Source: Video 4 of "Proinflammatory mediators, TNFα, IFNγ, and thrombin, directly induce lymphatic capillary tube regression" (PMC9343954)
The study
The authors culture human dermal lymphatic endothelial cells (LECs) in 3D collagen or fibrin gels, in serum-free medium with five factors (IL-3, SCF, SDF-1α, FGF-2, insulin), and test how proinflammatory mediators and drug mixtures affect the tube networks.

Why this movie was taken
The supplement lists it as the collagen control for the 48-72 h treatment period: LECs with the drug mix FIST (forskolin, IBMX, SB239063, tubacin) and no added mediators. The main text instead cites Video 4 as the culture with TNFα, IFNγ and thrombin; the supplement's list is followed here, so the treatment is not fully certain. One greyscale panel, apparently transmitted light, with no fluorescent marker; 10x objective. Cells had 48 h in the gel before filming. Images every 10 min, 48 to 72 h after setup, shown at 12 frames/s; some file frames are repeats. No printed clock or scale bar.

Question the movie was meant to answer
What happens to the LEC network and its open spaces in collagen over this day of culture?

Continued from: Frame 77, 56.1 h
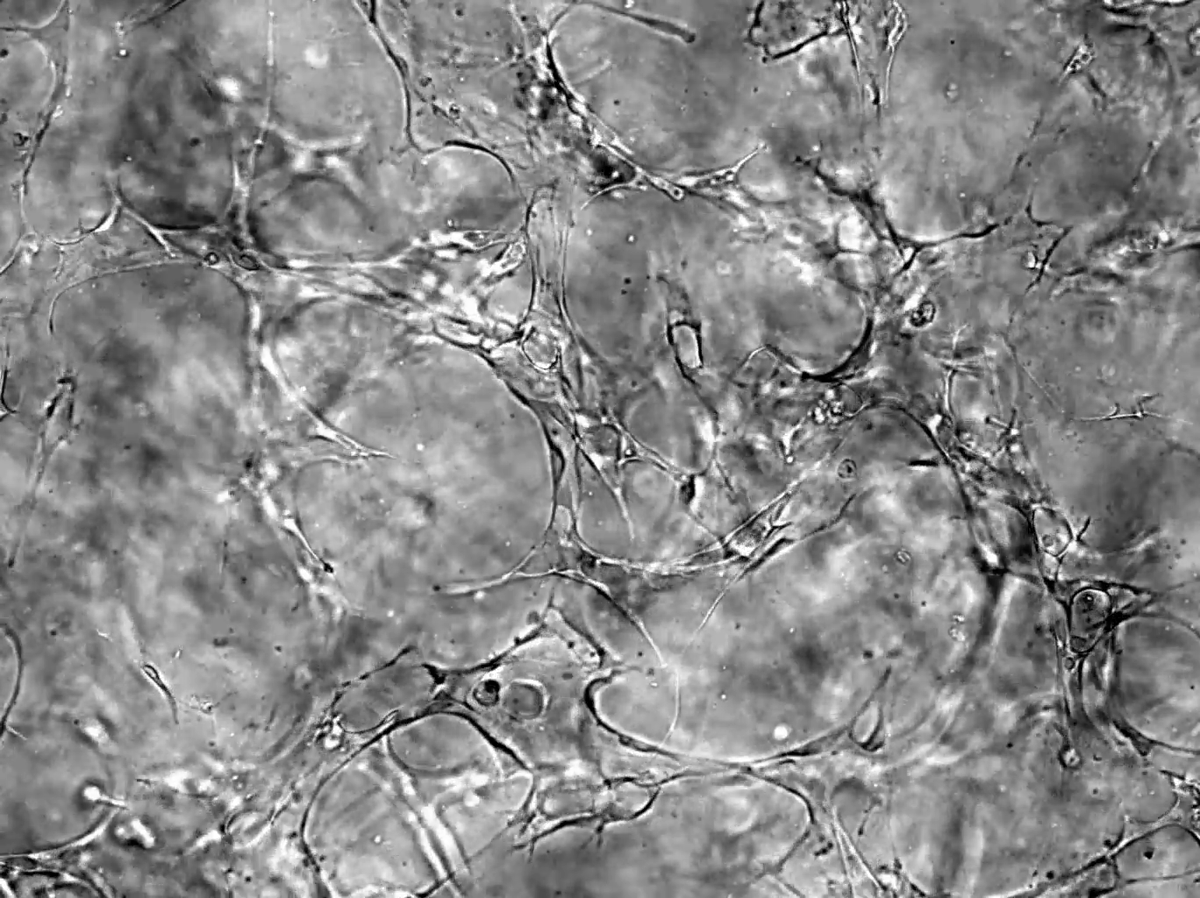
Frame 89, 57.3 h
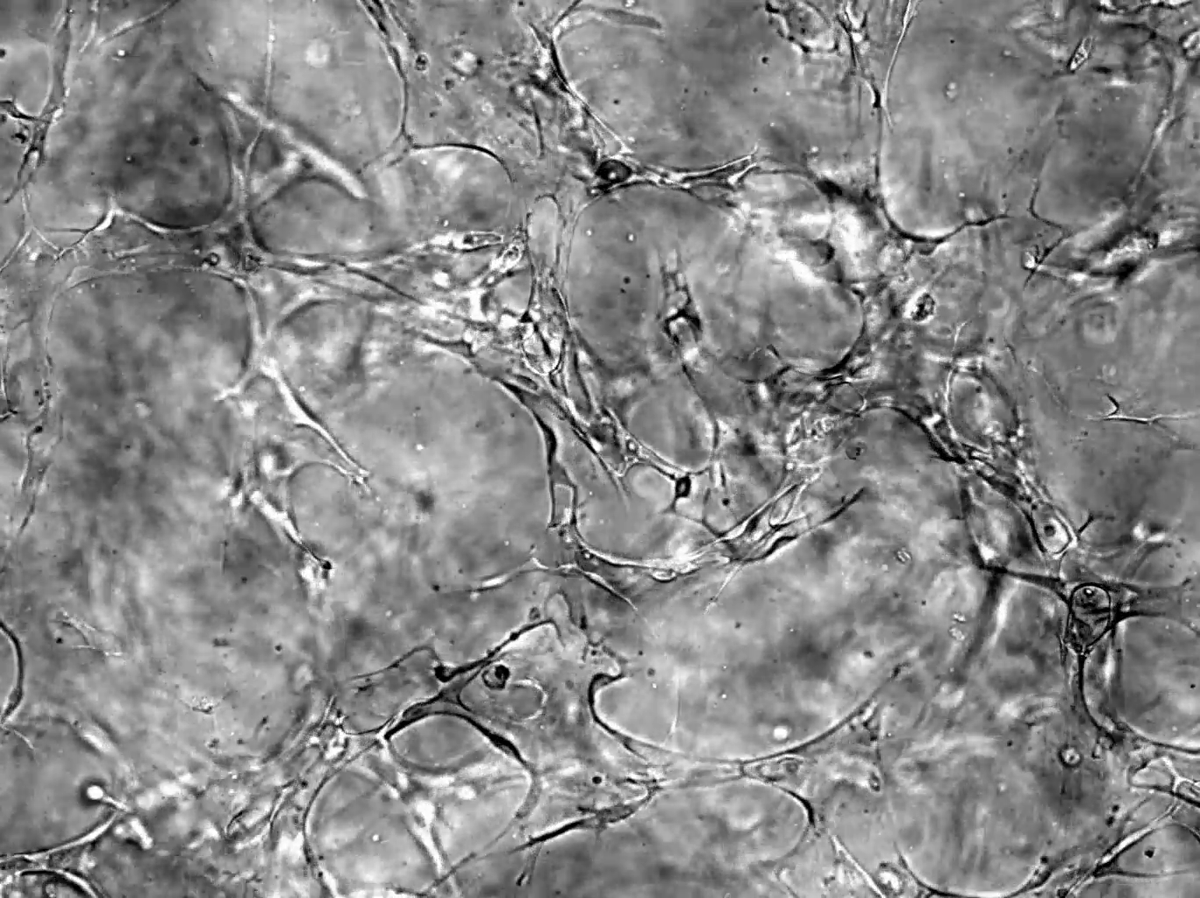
The LECs draw back the bridge's right-hand remnant: the stub shrinks from a thick rod to a small nub on the right-hand cord by 57.2–57.3 h, while the longer piece stays extended. A cell that withdraws a process probably disassembles its adhesions and reclaims the membrane and cytoplasm. Below the central arc, a fine process lengthens until about 56.7 h, then shortens rapidly, and the thin strand crossing to the lower cord loses its middle. Both changes leave the large space less divided.

Borders extend at the same time. The lower cord's right end becomes a longer, smoother arc, and the far-left arched edge now runs down to the previously isolated cell, probably by cells spreading and aligning along it. A forked cell at the upper left also stretches into a long spindle.

The small ring-shaped cell closes its gap almost completely, so its opening was not a stable lumen. The large spaces persist, which argues for local turnover of fine processes rather than network collapse.

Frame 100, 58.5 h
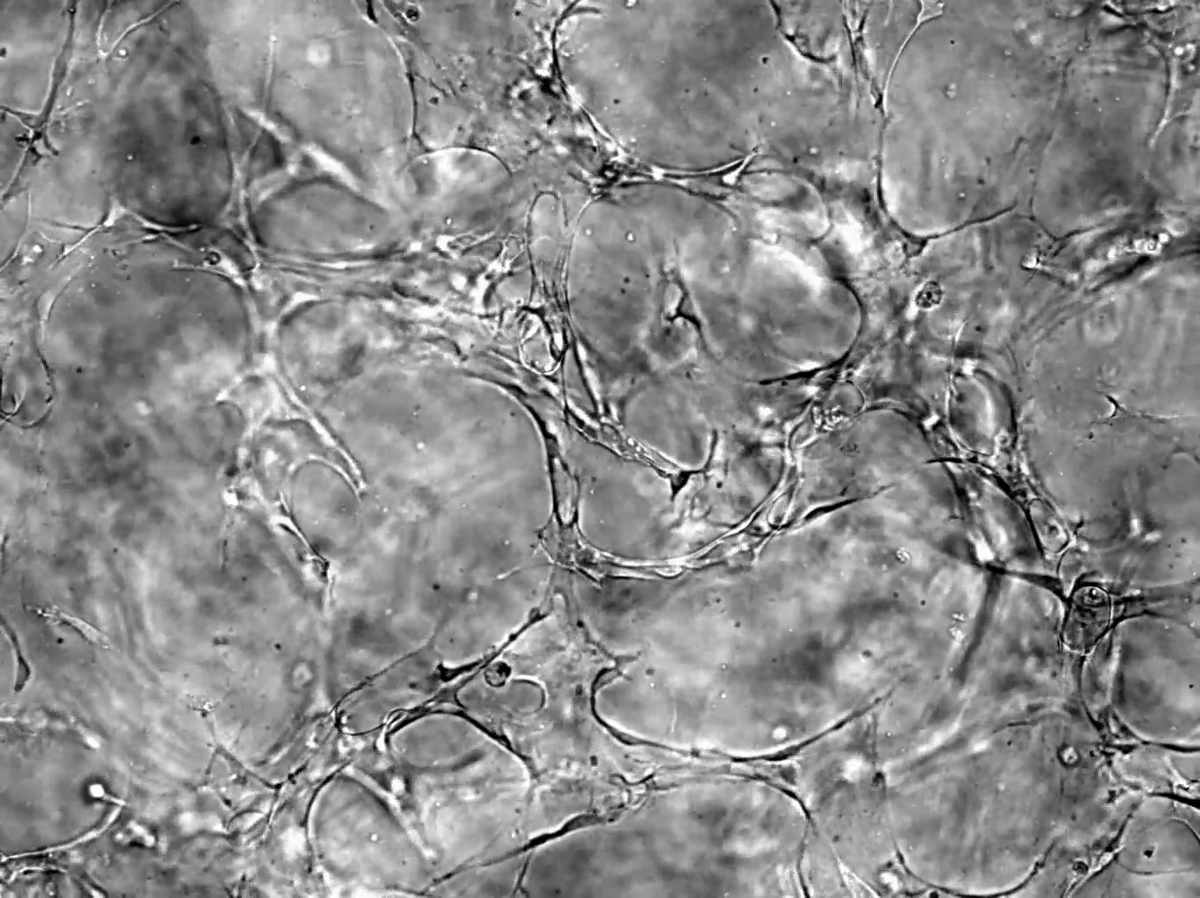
The LECs consolidate the central cord while withdrawing many of its side processes. The looser, multi-stranded arc joining the central-lower junction to the right-hand cells becomes a smoother band with two nearly parallel edges, probably as neighbouring cells align and tighten their contacts. This could be an early tube, but parallel edges alone do not show a lumen. Over the same interval, the long leftward process at the junction shortens to a stub, the fine process beneath the arc retracts, and the slender link from the dark node above is lost by 58.5 h.

The small former ring cell also thins and loses its lower tether. Probing continues at the bridge site: the right-hand cord re-extends its stub from about 57.5 h, the central piece lengthens toward it, and a faint thread seems to run between them by 58.3 h. Cells may be returning along a collagen track or a leftover membrane tether. A blurred strand also lengthens toward the right-hand cord from the lower network, perhaps a cell at another depth. The large spaces remain open, so retracting processes are being lost without visible inward pull on their borders.

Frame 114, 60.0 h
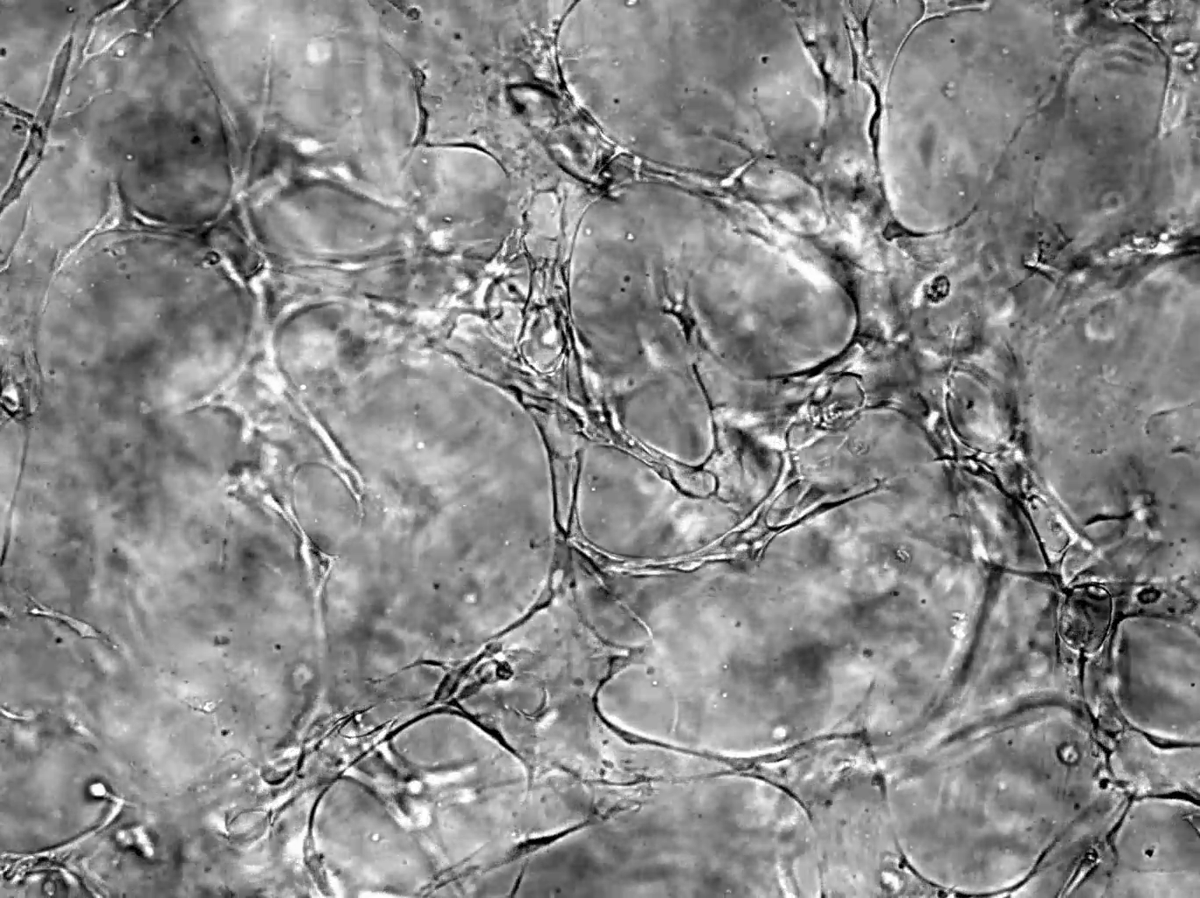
The LECs shift toward rebuilding links and smoothing borders, while the large spaces hold their size. Beside the central cords, the inner cord's dark, pointed end flattens into a smooth U by about 59.3 h. A strand above it lengthens until it meets the small former ring cell by 60.0 h, so the tether that cell had lost is replaced. Together they outline a small oval space, probably because cells spread along its edge, although this could still be gel enclosed by a loop.

Below the central junction, a new process grows toward the left tip of the lower arc and nearly reaches it by 60.0 h. The arc's free right tip meanwhile draws back, and its border now meets a descending strand, a re-routing rather than a loss. The blurred strand noted earlier now appears as a broad band reaching the right-hand cord, though defocus hides whether they join.

Retraction continues locally: the upper-right border loses its long side process, leaving a smoother bowl.

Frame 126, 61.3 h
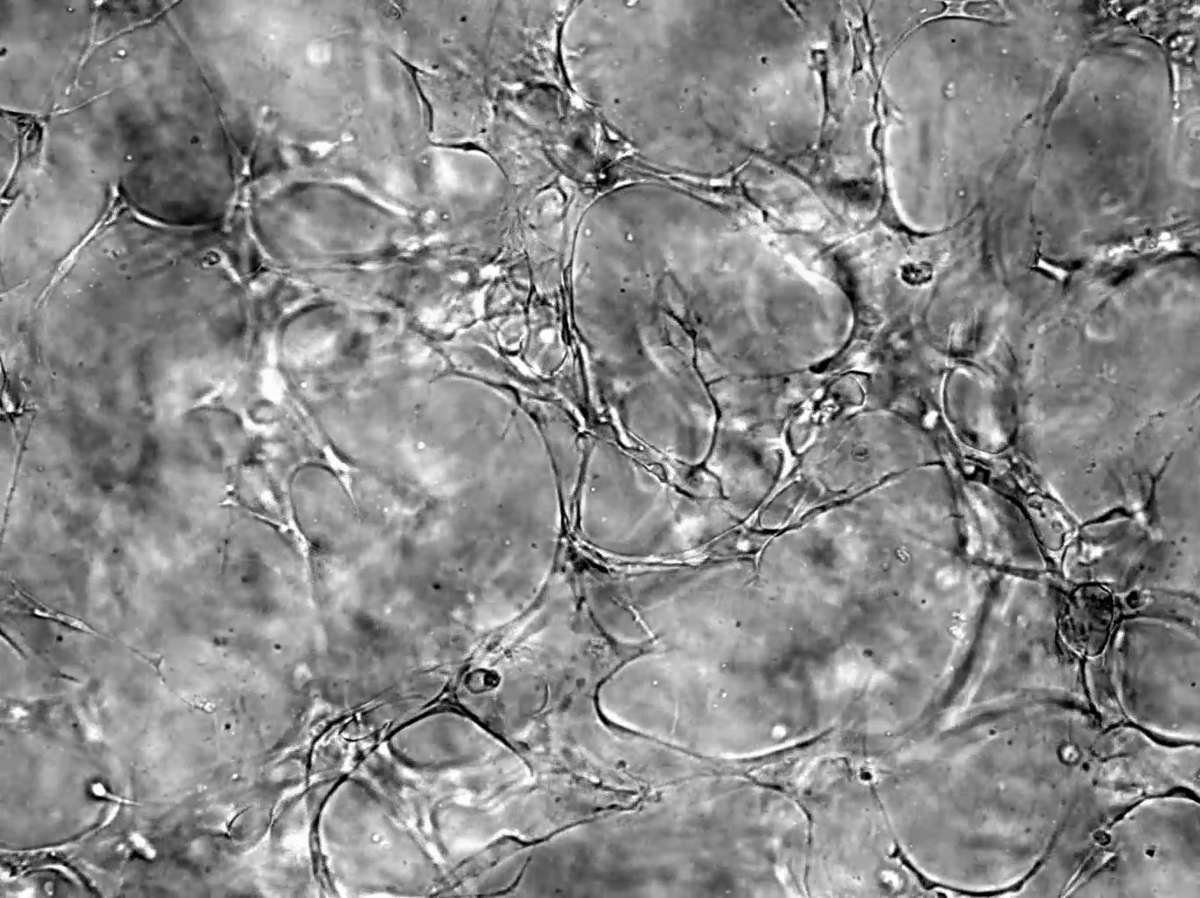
The LECs re-form a cross-link between the central and right-hand cords while the large spaces stay open. The forked process on the central cord lengthens from about 60.4 h and reaches the right-hand cord's stub by about 60.6 h, remaining there at 61.3 h. This is the old bridge's site, where both ends had kept extending toward each other; earlier failures mean one lasting contact does not prove a mature junction.

Below the central junction, the new process and the lower arc's left tip now probably touch, extending that border. The lower-left cord gathers its loose strands into a compact node and a smoother arch, probably as cells align and spread along the edge.

At the left, the granular cell flattens into a forked shape with a new sideways arm, while the strand below it fades through withdrawal or defocus. A right-hand cell also raises a branched, spiky tip, so actin-driven probing continues alongside consolidation.

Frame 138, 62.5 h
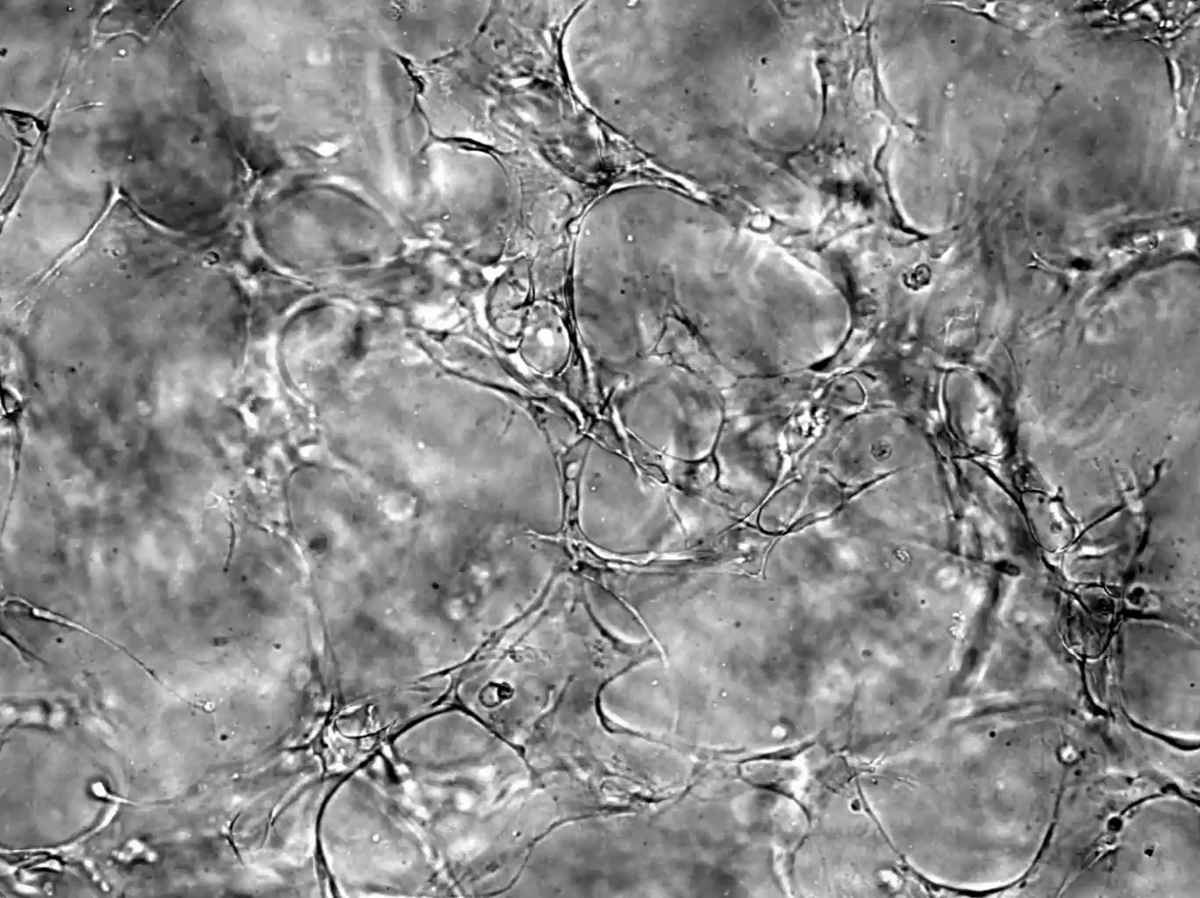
The LECs close off smaller spaces by reshaping borders, but the cross-link I described as re-formed lets go again. The central cord's forked process ends short of the right-hand cord by about 61.9 h and stays detached, so this site still lacks a lasting junction. Nearby borders do not visibly spring back, favouring local release of a weak contact.

Within the large central space, the long branched process shortens at its tip and bows. With a strand from the inner cord, it outlines a rounded compartment from about 62.1 h, which could be an early lumen or simply a loop around gel.

Below the central junction, the new process extends past the lower arc's left tip, while the junction sends a short spike leftward. At the left, the forked cell withdraws its side arms, leaving a frayed tip, as its lower process appears to reach the lower-left node. This probably redistributes cytoplasm and adhesion along one axis, although focus also shifts there.

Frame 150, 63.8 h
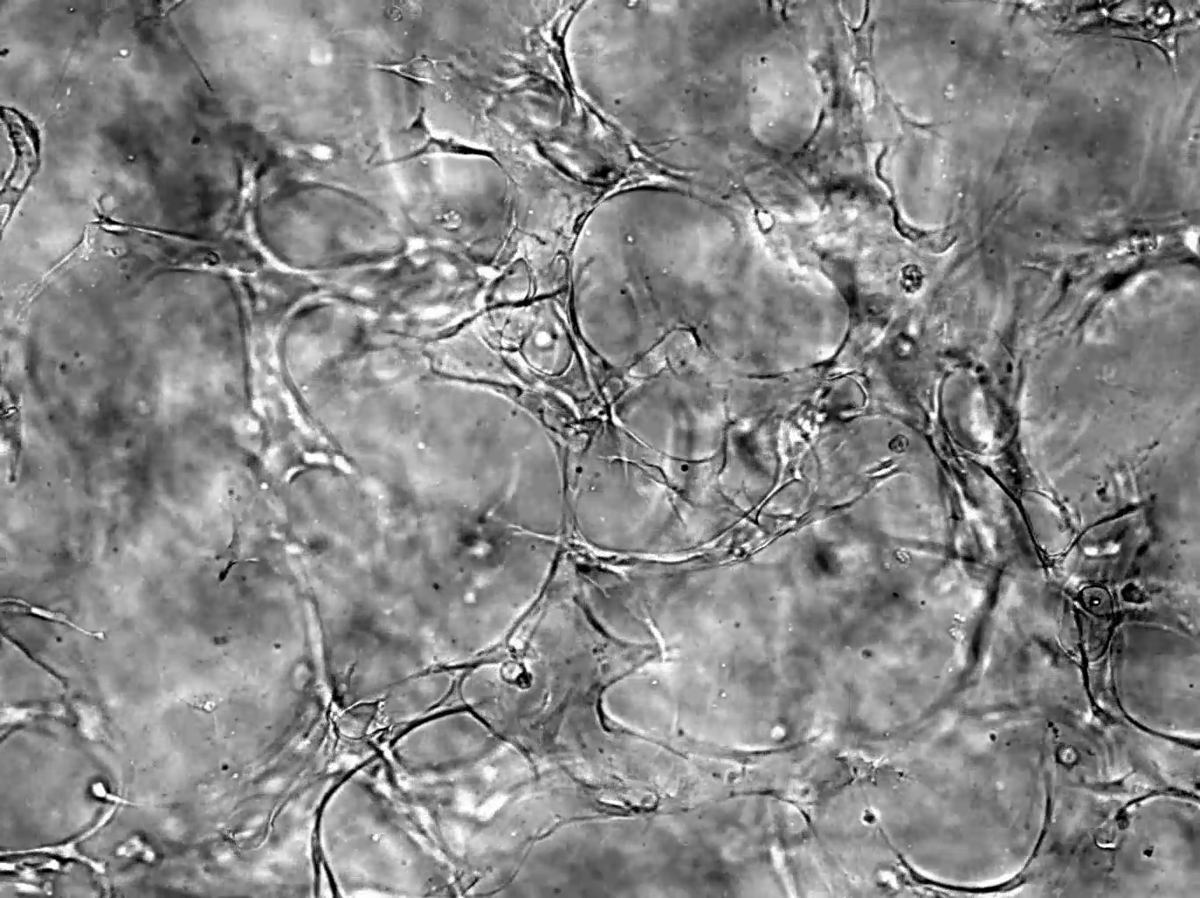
The LECs redistribute material along their cords: the vertical cord entering the central-lower junction slims from a two-edged, beaded band to a single taut-looking line by 63.8 h, while its attachments hold. Cells have probably moved cytoplasm into neighbouring segments or slid along the strand. Below the junction, the two-edged descending cord also narrows and bends, and the rounded body beside it shifts until it touches the cord by 63.8 h. Capture of a dying cell is possible, but no uptake is visible.

Near the upper left, the forked cell loses its link to the strand below by about 63.2 h, and both pieces then extend sideways. The junction's leftward spike lengthens, while the branched process in the large central space simplifies to a hook.

The rounded compartment I raised as an early lumen now lacks a clear right wall, so a transient loop is likelier, although defocus contributes. The large spaces keep their size, so these changes remain local.

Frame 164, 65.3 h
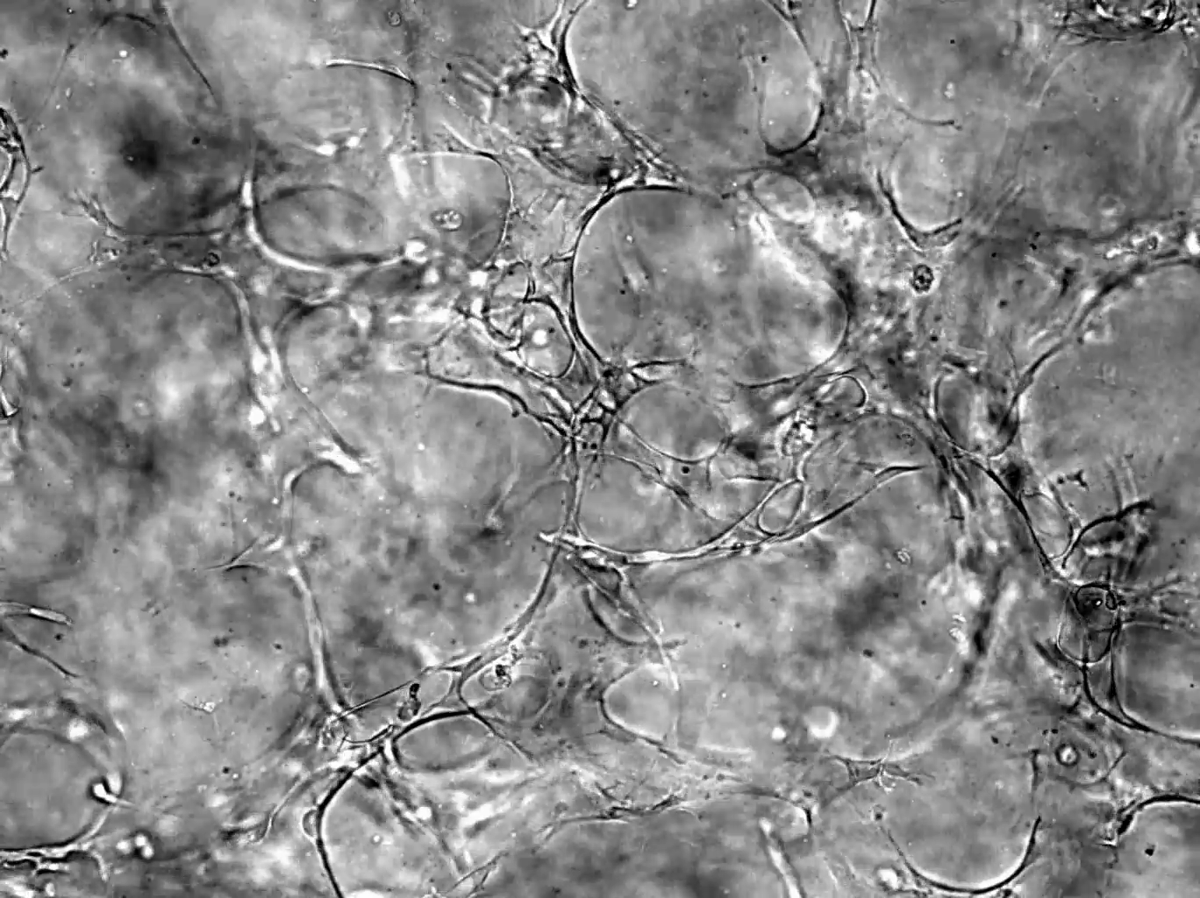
The LECs are closing gaps in their borders while withdrawing free processes. Farthest right, the spiky, open edge between the right-hand cord and the upper-right cord becomes a smooth arch by 64.8–65.2 h, giving the large space beside it a curved wall; cells probably spread along the edge and joined, though focus also sharpens there. At the left, the curved cell edge at the cord's broken middle extends downward from about 64.4 h and meets the lower cord, making a nearly continuous border. The small spiky cell beside it stretches an arm to the same cord by about 65.1 h, so probing has probably become adhesion there. Near the upper left, the forked cell's pointed outline gives way to a smooth arch around a space.

Pruning continues: the long process crossing left from the inner cord disappears by about 64.6 h, and the junction's leftward spike, still long at 64.8 h, shortens abruptly to a stub. The hook in the large central space flattens toward its base. Below it, the compartment I called a transient loop again has a rounded outline, so that dismissal was premature, though a lumen remains unproven. At the old bridge site, the central arc's right arm extends until its tip lies close to the right-hand cord.

